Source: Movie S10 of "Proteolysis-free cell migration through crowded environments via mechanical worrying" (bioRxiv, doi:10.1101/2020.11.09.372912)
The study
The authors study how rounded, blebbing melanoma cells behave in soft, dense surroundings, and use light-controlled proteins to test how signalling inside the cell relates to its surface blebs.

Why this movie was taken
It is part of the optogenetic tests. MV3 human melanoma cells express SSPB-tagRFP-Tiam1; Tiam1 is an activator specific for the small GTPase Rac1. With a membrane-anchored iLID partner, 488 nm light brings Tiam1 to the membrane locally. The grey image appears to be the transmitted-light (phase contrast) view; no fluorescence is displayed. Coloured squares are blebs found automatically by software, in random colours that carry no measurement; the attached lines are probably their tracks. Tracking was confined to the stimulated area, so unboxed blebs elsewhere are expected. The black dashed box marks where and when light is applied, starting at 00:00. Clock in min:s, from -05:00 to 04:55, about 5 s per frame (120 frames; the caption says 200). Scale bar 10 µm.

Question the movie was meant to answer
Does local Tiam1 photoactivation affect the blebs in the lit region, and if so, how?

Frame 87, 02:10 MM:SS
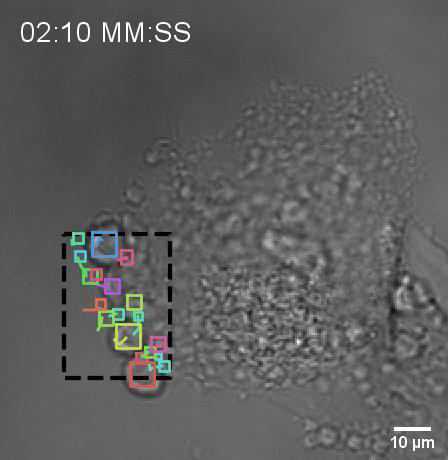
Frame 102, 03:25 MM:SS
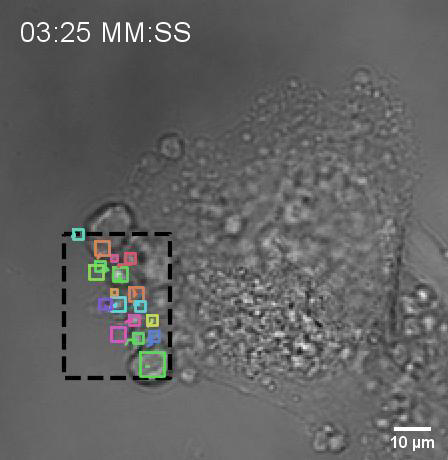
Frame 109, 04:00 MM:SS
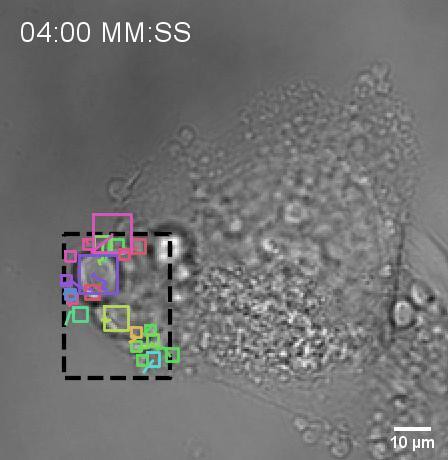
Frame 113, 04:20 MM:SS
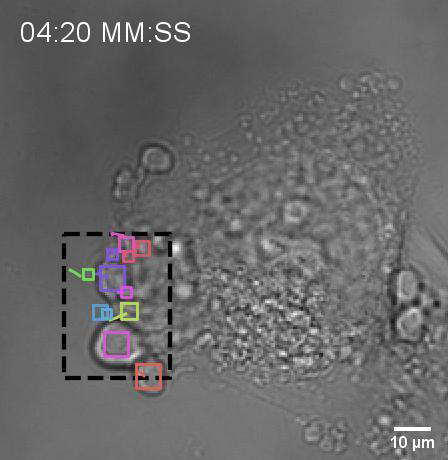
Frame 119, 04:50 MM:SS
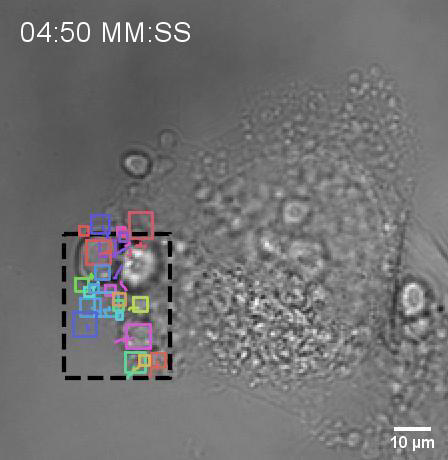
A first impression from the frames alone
Fine blebbing is replaced by smooth margin and a few large blebs near the light, while far margin keeps fine blebs. Seen: before light, small bulges line most of the margin. By about 03:10 the lower margin is nearly smooth and the upper-left margin has only a few rounded blebs on otherwise bare edge, while small blebs persist on the far upper margin. Inference: this looks like coarsening. Large blebs may drain pressure or take up membrane from neighbouring small ones, so the effect falls with distance. A diffusing Rac1 signal that quiets small blebs would give a similar gradient. The notes treat the edges separately, but the distance gradient suggests one process.

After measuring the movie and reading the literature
Unlit lower cell edge loses its blebs
In one blebbing melanoma cell, an unlit stretch of edge lost about half its blebs within minutes of switching on a Rac1 activator nearby, but the change does not fade with distance from the light, and other stretches of the same edge were already drifting just as much before the light, so the light may not be the cause.

At 00:00 light recruits the Rac1 activator Tiam1 to the left edge of a blebbing melanoma cell, and blebs there grow, as the paper reports. The first reader saw unlit margins change too and proposed one coarsening process that fades with distance.

The tests that came out against this come first. Across 17 unlit sectors, change does not depend on distance (Spearman -0.06 and -0.10, p=0.82 and 0.70). At about 20 um the lower edge lost texture and the upper-left gained it. Upper-left blebs about 7 um across were already there a minute before light, and part of the upper edge was quietening before light. In a dark-only comparison, 10 of 17 sectors left their earlier range in fine texture and 11 of 17 in coarse; after light the counts were 11 and 14. The edge wanders on this timescale by itself. The control that would settle cause, unlit edges in cells with light but no Tiam1, is not provided.

What remains is one clear event. The lower margin, 12-26 um from the box, carried 6.5-9.2 blebs per frame in ten-frame means throughout the five dark minutes, and 3.3-4.6 in the last 30 frames. By eye it becomes a thin line. The fall below its dark range lies within about 00:25-02:05, and granule contrast argues against focus loss. Its texture had been rising before light, so part of the drop is from a peak. My automatic roughness measure did not fall, and the outline moved in about 2 um, so I do not claim spreading.

Cause is untested. Spontaneous switching is the leading reading, about 45%. Rac1 or light spilling past the box is possible, since raising Rac1/Cdc42 abolishes blebbing in whole cancer cells (PMC3492328), but no fluorescence is shown. Competition for membrane or volume is possible too: in Movie 9, one fibroblast, the far side shrank from 23457 to 17517 pixels as the lit side grew, then partly recovered. Against it, that side was already declining and the cell body shrank steadily as well. Movie 6 leans the same way but is unclean.

The paper measures lit regions only and says just that PI3K light raised proximal but not distal bleb size. Bleb loss on unlit edge is not reported. This is one edge in one cell: worth counting in the authors' 12 Tiam1 and 7 control cells, not a finding yet.

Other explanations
1) Active Tiam1/Rac1 or stray light reaching past the box quietens blebs there (about 25%). FOR: timing within about 2 min; PDGF restoration of Rac1/Cdc42 abolishes blebbing in whole cancer cells (PMC3492328). AGAINST: inside the box blebs enlarge, so dose must reverse the effect; the upper-left edge at equal distance rose; the lower outline moved in by about 2 um, so a spreading lamella is not shown. No fluorescence is shown, so spread could not be tested.
2) Competition: lit blebs draw membrane, volume or pressure from the rest (about 22%). FOR: Movie 9 far-side area fell about 25% as the lit side rose 13226 to 21693 px, and partly recovered. AGAINST: pre-light decline and steady body shrinkage in Movie 9; upper-left rose in the main movie; no gradient. Conservation cannot be tested from one plane.
3) Focus or height change (about 8%). FOR: illumination drifts; Movie 6 far blebs blur. AGAINST: granule contrast steady; the edge line stays sharp.

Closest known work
Nearest opened: PMC3492328 (passages): PDGF restoration of Rac1/Cdc42 abolishes blebbing and causes spreading in colorectal cancer cells. Same: bleb loss with raised Rac1. Differs: whole-cell, not beside a local light spot, and here no spreading was measured. PMC13279283 (passages): local opto-PI3K or opto-Tiam1 activates Rho on the opposite side of HL-60 cells through membrane tension. Same: local tool, long-range effect. Differs: reads Rho, not blebs. PMC4900667 and PMC3989058: abstracts only. Left as new: only the unmeasured possibility of bleb loss on unlit edge beside a local Rac1 activation, seen in one Tiam1 cell. Search limited to open-access titles and abstracts.

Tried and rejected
Distance gradient: none. Spreading sheet, my first leading reading: outline moved in, not out, so dropped. Dark-only drift test: came out against a light effect. Outline roughness: did not fall; it used a simple threshold on a faint line and was not validated, so it is reported but weighs little. Global focus loss: not supported for the lower edge. Fixed zones replaced by an edge-following band; sectors by the box pick up drawn boxes and are left out of claims, although sector 115-125 deg is among the 17. First Movie 9 measure included a neighbouring cell, redone on 130-235 deg. Not possible: control cells, Rac1 or Tiam1 spread, membrane conservation.

